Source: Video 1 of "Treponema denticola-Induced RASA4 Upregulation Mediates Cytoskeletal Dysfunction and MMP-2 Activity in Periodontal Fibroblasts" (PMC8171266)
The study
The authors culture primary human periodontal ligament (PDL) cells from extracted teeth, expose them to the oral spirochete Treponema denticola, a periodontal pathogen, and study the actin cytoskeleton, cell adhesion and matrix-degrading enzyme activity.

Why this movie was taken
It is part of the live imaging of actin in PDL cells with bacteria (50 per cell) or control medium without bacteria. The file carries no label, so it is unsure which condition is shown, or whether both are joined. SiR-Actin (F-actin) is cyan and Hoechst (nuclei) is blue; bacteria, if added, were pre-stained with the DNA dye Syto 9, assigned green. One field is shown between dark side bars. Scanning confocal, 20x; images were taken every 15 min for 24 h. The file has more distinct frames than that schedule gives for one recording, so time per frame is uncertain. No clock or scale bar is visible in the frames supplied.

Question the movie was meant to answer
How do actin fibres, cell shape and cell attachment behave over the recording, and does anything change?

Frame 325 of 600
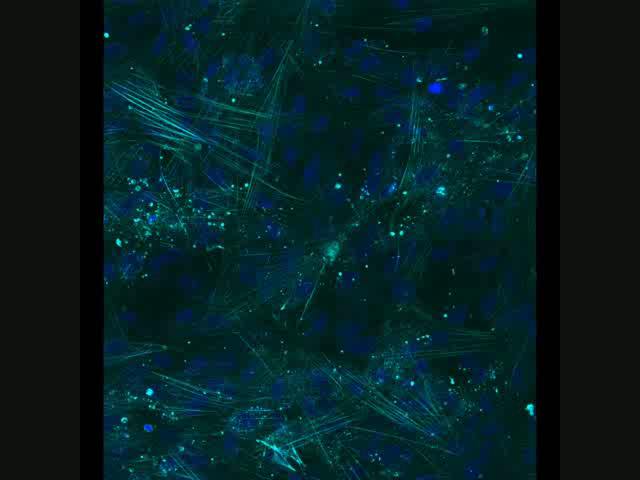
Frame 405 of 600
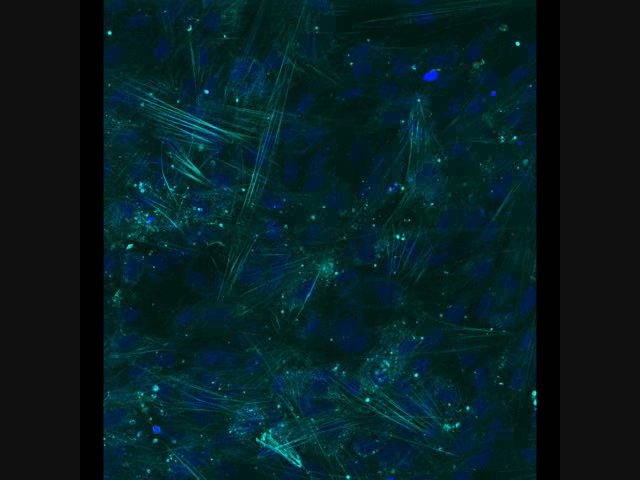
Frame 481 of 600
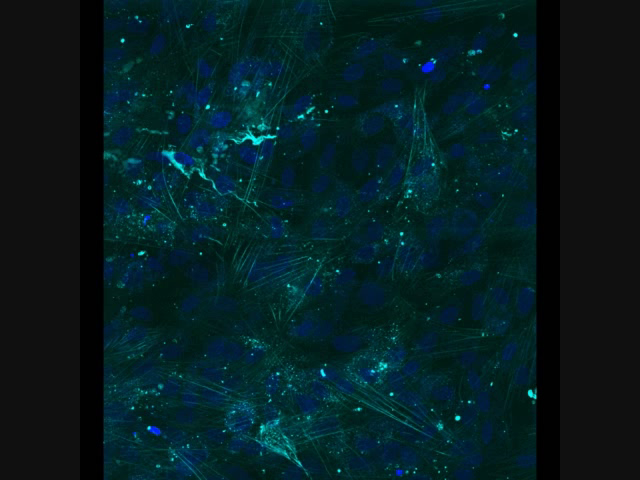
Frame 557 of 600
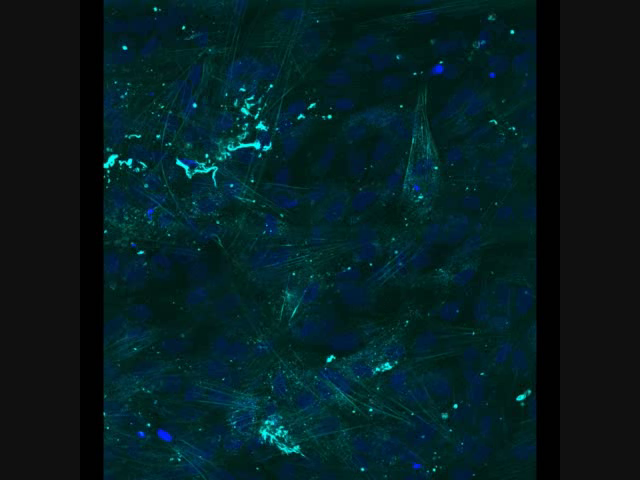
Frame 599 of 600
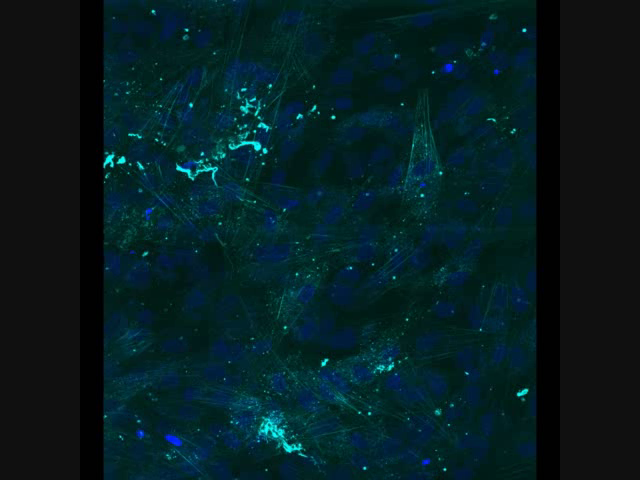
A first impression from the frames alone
Two thick stress-fibre bundles fail together after slow dimming, and the cell beside them collapses soon after. Seen: the brightest bundles in the layer stay straight to about frame 445. At frame 462 they are replaced by a haze and a short bright stub, and by frame 479 by crumpled SiR-Actin ribbons. Dense bodies then appear at the adjacent left edge by frame 496, a few images later. Established: a fibre that loses an anchor under myosin tension recoils or buckles. Inference: both bundles may belong to one cell or share an anchor, and losing them may have overloaded the next cell, a load-transfer cascade. The left-edge timing could be chance.

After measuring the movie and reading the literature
Contracting cell collapses suddenly in bacteria-free control
Once in what is very probably the bacteria-free control movie, two thick actin bundles that probably belong to one cell gave way together between two images, the bundles crumpled into bright ribbons beside a shrinking nucleus, and debris appeared next to them one to two images later.

This is one event in one movie. The tests that would settle its cause (adhesion, membrane and death markers, an unilluminated field, laser cutting) cannot be run on these files, and one test I could run went against the single-cell reading: the two bundles did not move together beforehand.

The movie is very probably the bacteria-free control. Its first frame matches the still labelled Control in Supplementary Figure 1, and the other movie matches the one labelled Td. So the event cannot readily be put down to bacteria.

The 600 frames hold about 80 images. In image 61 a broad fan of stress fibres and a shorter bundle below it are straight; in image 62 both are gone. What was lost reappears as one continuous V-shaped haze at their right-hand and lower ends, with a nucleus inside it. Two images later there are crumpled actin ribbons, and that nucleus lies against one, then shrinks while staying bright. I infer one cell that lost its left-hand attachments, recoiled and probably died.

The first description needs two corrections. The dimming was not slow: both bundles kept their contrast, then each lost 22% over the last two images, more than in any of 29 earlier steps. And the change beside them starts earlier than stated, in the very next image, with a second site at upper right following the same course.

Was it a cascade? The order fits. But only one newly condensed nucleus appears at the site, and the material could be the same cell's margins. Thirteen debris detections across the movie show no significant clustering (p 0.14-0.36), with low power.

Comparison fibres largely held their contrast and the ribbons last to the end, so focus, bleaching and splicing do not explain it. Nuclei under the collapse brightened for a while, but this did not clearly repeat at the ten other debris events and may be compression.

The nearest paper I opened describes actin-rich footprints left by retracting apoptotic cells, fibroblasts included. What remains new is one example in an untreated ligament-cell layer. The source paper does not report or plot it in the text and figures I read. The practical point is modest: in this single control field, debris and crumpled actin appear without added bacteria, so they are not by themselves evidence of bacterial action in the challenged movie. Whether imaging stress is the cause is untested.

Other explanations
1. Load-transfer cascade between cells (about 15-20%). For: two adjoining sites change one to two images after the bundles. Against: only 1 newly condensed, persistent nucleus appears at the site (image 64), although one could lie off the left edge. 13 debris detections over the movie show no significant space-time clustering (within 80 px and 3 images: 4 pairs against 2.5 expected, p=0.21; 9 settings, p 0.14-0.36). Three of the 13 are this event, and the power is low.

2. Two separate cells failing together by chance or from shared stress (about 15%). For: the bundles did not move together beforehand. Against: equal 22% pre-failure dimming, same-interval failure, continuous V, one shrinking nucleus.

3. Imaging or dye stress as the trigger (about 50% that it contributes; compatible with the main reading). For: debris-forming events start from about f69-89 in the control and go on for the whole movie. Untested: there is no unilluminated field.

4. Focus, bleaching, splice or codec artefact for the event itself (under 3%): comparison regions hold and the ribbons last to the end. The outline of the haze in image 63 is partly compression.

5. Bacteria (under 5%): the first frame matches the still labelled Control, and Video_2 matches the one labelled Td. This is a match by eye, as the file carries no label.

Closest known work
Nearest opened: PMC12528690 (passages). Apoptotic cells, including mouse embryonic fibroblasts, retract and leave F-actin-rich 'footprints' on the substrate that turn into vesicles, with ROCK1 involved. Same: retraction with actin-rich remnants left in place. Differs: apoptosis was induced and marked; remnants are thin membrane tracks, not buckled thick bundles. Left as new: only this single example in an untreated periodontal ligament layer, with equal dimming of two bundles just before failure.

PMC3749209 (abstract only): spontaneous strain events in stress fibres recruit paxillin and zyxin for repair. Same: tensed fibres fail stochastically. Differs: local and repaired, no cell collapse.

PMC11468280 (passages opened): Hoechst dose and exposure limits in live imaging; bears on the imaging-stress rival only.

PMC11853634 (abstract only): fibroblast mitochondrial phenotype from phototoxicity; not actin.

PMC8171266: source, opened.

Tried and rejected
Slow dimming over hours: rejected, replaced by a 22% drop over two images. Joint movement of the bundles beforehand: not supported. Space-time clustering of debris events: not significant, low power. Repeat of nuclear brightening at other events: not clear. Tracing the shrinking nucleus before image 62: failed, nuclei too faint and blocky. Local correlation for event finding and a first, too permissive debris detector: dropped. Onset of the same sequence in Video_2: not visible, ribbons predate its first frame.

